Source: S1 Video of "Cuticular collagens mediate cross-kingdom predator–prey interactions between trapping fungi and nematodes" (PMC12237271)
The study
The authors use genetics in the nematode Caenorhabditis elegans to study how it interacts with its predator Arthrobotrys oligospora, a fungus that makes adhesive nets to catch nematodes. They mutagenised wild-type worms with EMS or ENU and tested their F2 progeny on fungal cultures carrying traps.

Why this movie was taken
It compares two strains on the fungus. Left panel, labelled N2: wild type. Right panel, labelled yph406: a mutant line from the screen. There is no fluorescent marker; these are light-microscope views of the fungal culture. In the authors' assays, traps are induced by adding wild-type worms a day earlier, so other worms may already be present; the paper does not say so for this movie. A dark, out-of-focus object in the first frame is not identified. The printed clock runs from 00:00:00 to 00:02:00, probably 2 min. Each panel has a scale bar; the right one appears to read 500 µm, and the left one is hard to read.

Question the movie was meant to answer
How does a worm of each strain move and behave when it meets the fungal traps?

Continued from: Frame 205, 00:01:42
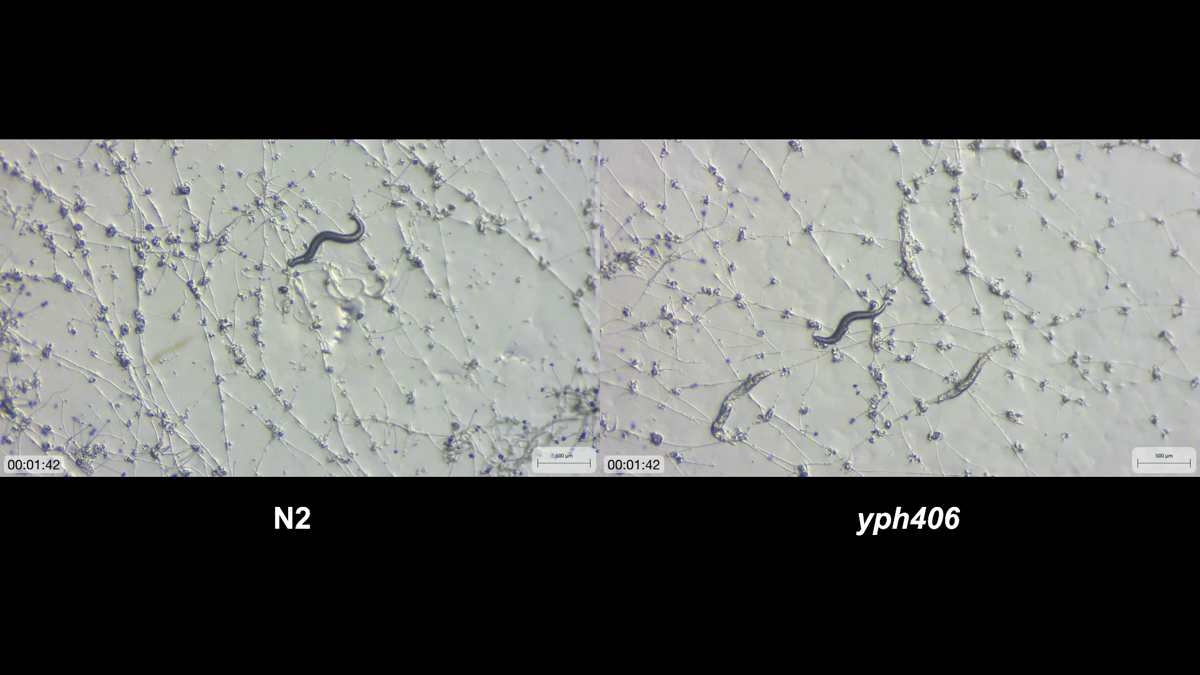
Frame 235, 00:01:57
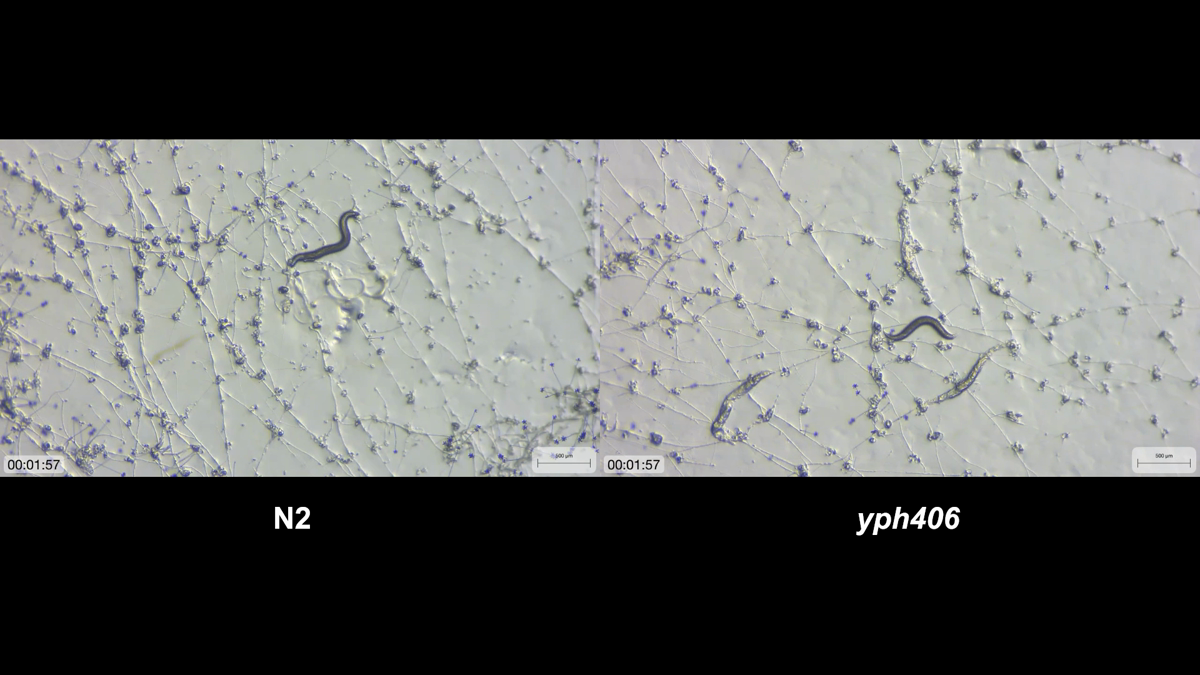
The mutant slides back over the strand it had just recrossed, so those nets again fail to hold it. From 103 to 112 s it crawls forward with its head leading, at a fairly steady tenth of a body length per second or slightly less, and draws its tail clear on the far side by 111–112 s. The strand stays in place. A fine strand left hanging at the previous nets comes loose at one end as the worm brushes it at about 103 s. Any bond gave way under ordinary crawling force. From 112 to 117 s the worm barely moves and slips back by less than a tenth of its length, bringing its tail close to a net. A pause with a slight reversal fits best, but a fresh snag cannot be excluded.

The wild-type worm's head has stayed anchored for about 69 s. It pulls backward until about 108 s, pushes forward briefly around 109–112 s, then pulls backward again, with bends now travelling more slowly than in its first attempts. Its tail tip rests on a neighbouring net at 103–105 s and again at 108–110 s, coming away each time, then returns at 114 s and is still there at 117 s, so a second bond may be forming. The first bond outlasts repeated effort in both directions without paralysis. The contrast fits weaker adhesion in yph406, but one worm per strain cannot prove it.

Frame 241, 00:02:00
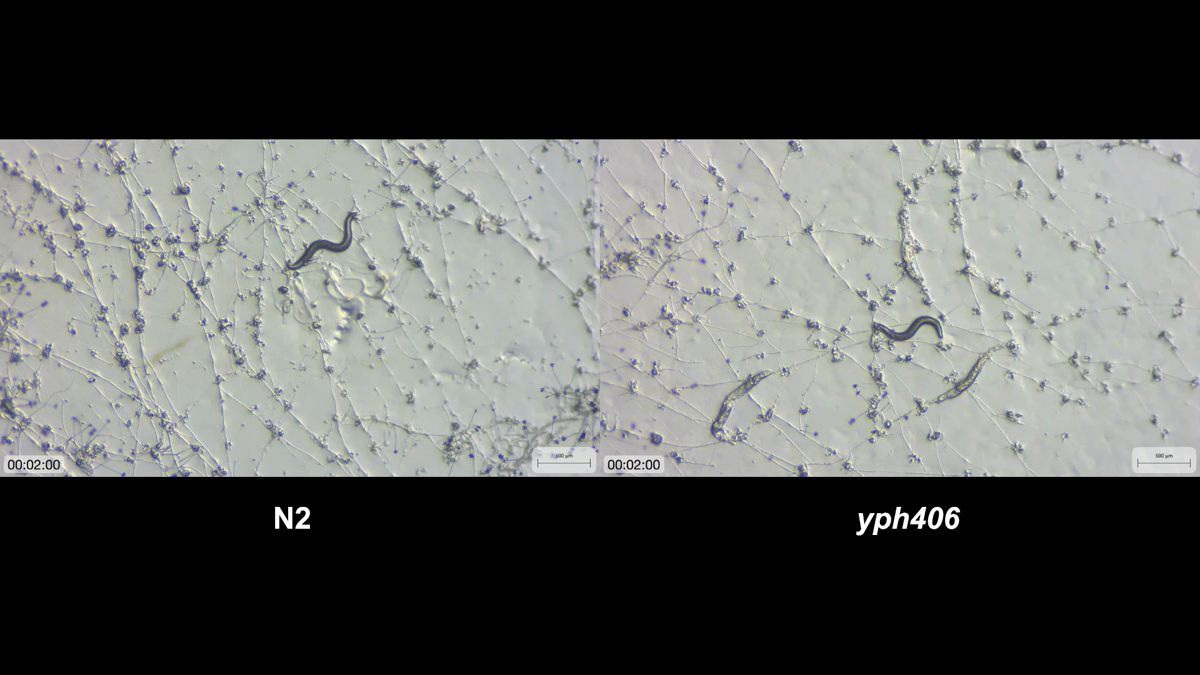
The mutant keeps backing into the net cluster behind it, hesitantly at first and then faster in the last second. Both ends shift the same way by roughly an eighth of its length, so its tail now lies on or among those nets. The body is therefore not pinned, which weakens the fresh snag I left open at 117 s. Pushing into a net does not test adhesion as pulling away would, however, so a bond at the rear could be forming as the movie ends.

The wild-type worm is still held by the head after about 72 s. Its snout pivots slightly at the net without coming away, while a bend deepens in the adjacent half of the body. Its tail tip has now stayed at the same neighbouring net for about six seconds, longer than either earlier contact, and swings little, so the worm may be sticking at both ends; gentler, slower bending could also explain it, and the movie ends before a pull tests it. Muscle activity continues, so the worm is restrained but not visibly paralysed. In other work, trapped wild-type worms struggle for many minutes before going quiet (PMC12205622), so this is an early stage of capture.

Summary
*Arthrobotrys oligospora* catches nematodes with adhesive nets, and a worm stays free only if its pull overcomes the bond between cuticle and trap. Both fields carry nets from the start, and no new traps are seen to form over two minutes. By 18 s both worms are on the agar and crawling with strong bends. The wild-type worm touches one group of nets with its head at 19–24 s and comes away, then returns to them, and from about 48 s its snout stays at one net. It remains there, within about 0.1 mm, to 120 s, about 72 s. Meanwhile it alternates between pulling and pushing: bends run from tail to head with the body drawn taut at about 51–77 and 87–108 s, as in backing out, and from head to tail with the body bunched against the net at about 78–86 s. The worm is probably glued by the head but not paralysed. Its tail tip also rests on another net for the last six seconds and may be sticking. The yph406 worm repeatedly meets and crosses nets, notably at 61–68, 69–80, 96–98 and 103–112 s. It pauses, reverses and turns. Its passage shifts one small net by about 30–40 µm and leaves a fine strand displaced, but every possible bond fails within seconds. At 120 s it is still moving, backing into another cluster. Neither penetration nor digestion of either released worm is seen.

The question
The movie answers partly. The wild-type worm crawls normally, then becomes anchored by its head and struggles without release; the 58, 86 and 120 s frames show the same end at the same net in changing postures. The yph406 worm moves through nets with normal-looking bends, reversals and turns, and is never lastingly held; it lies in different places at 33, 58, 86 and 120 s. This contrast fits weaker adhesion to the mutant, since it slides along nets and disturbs them rather than simply avoiding them. However, there is one worm per strain, on different net layouts, the mutant is somewhat shorter (about 0.9 against 1 mm), and adhesive contact itself is not resolved. The mutation's mechanism cannot be judged.

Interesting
1. The wild-type worm spends about 45 s among nets, and frees its head from the same group of nets once, before one holds. Adhesion may need a particular body region, firm pressure or enough contact time. Sure of the delay, unsure of its cause. Test: high-magnification filming of many worms, scoring each contact's site, duration and outcome.

2. The trapped wild-type worm first tries to back out for about 26 s, then pushes forward, then backs again, as its bend direction and its taut or bunched body both show. Repeated reversal is probably driven by touch at the caught head, but that is a guess. Fairly sure of the alternation, although one image per second limits it. Test: film at ten or more images per second and compare touch-defective worms; in other work trapped worms struggle for about 20 minutes before a touch-dependent quiescence (PMC12205622).

3. The yph406 field contains worm-shaped, granular, net-studded bodies, probably consumed prey. If so, this fungus could capture worms, making generally defective traps a less likely explanation. Fairly sure they are carcasses, but their strain and capture time are unknown. Test: put differently marked wild-type and mutant worms on the same nets, and compare fungal adhesion to isolated cuticles. A trap-surface protein, TEP1, is needed for efficient capture of wild-type worms (PMC10662756), so binding of such proteins to each cuticle is worth comparing.

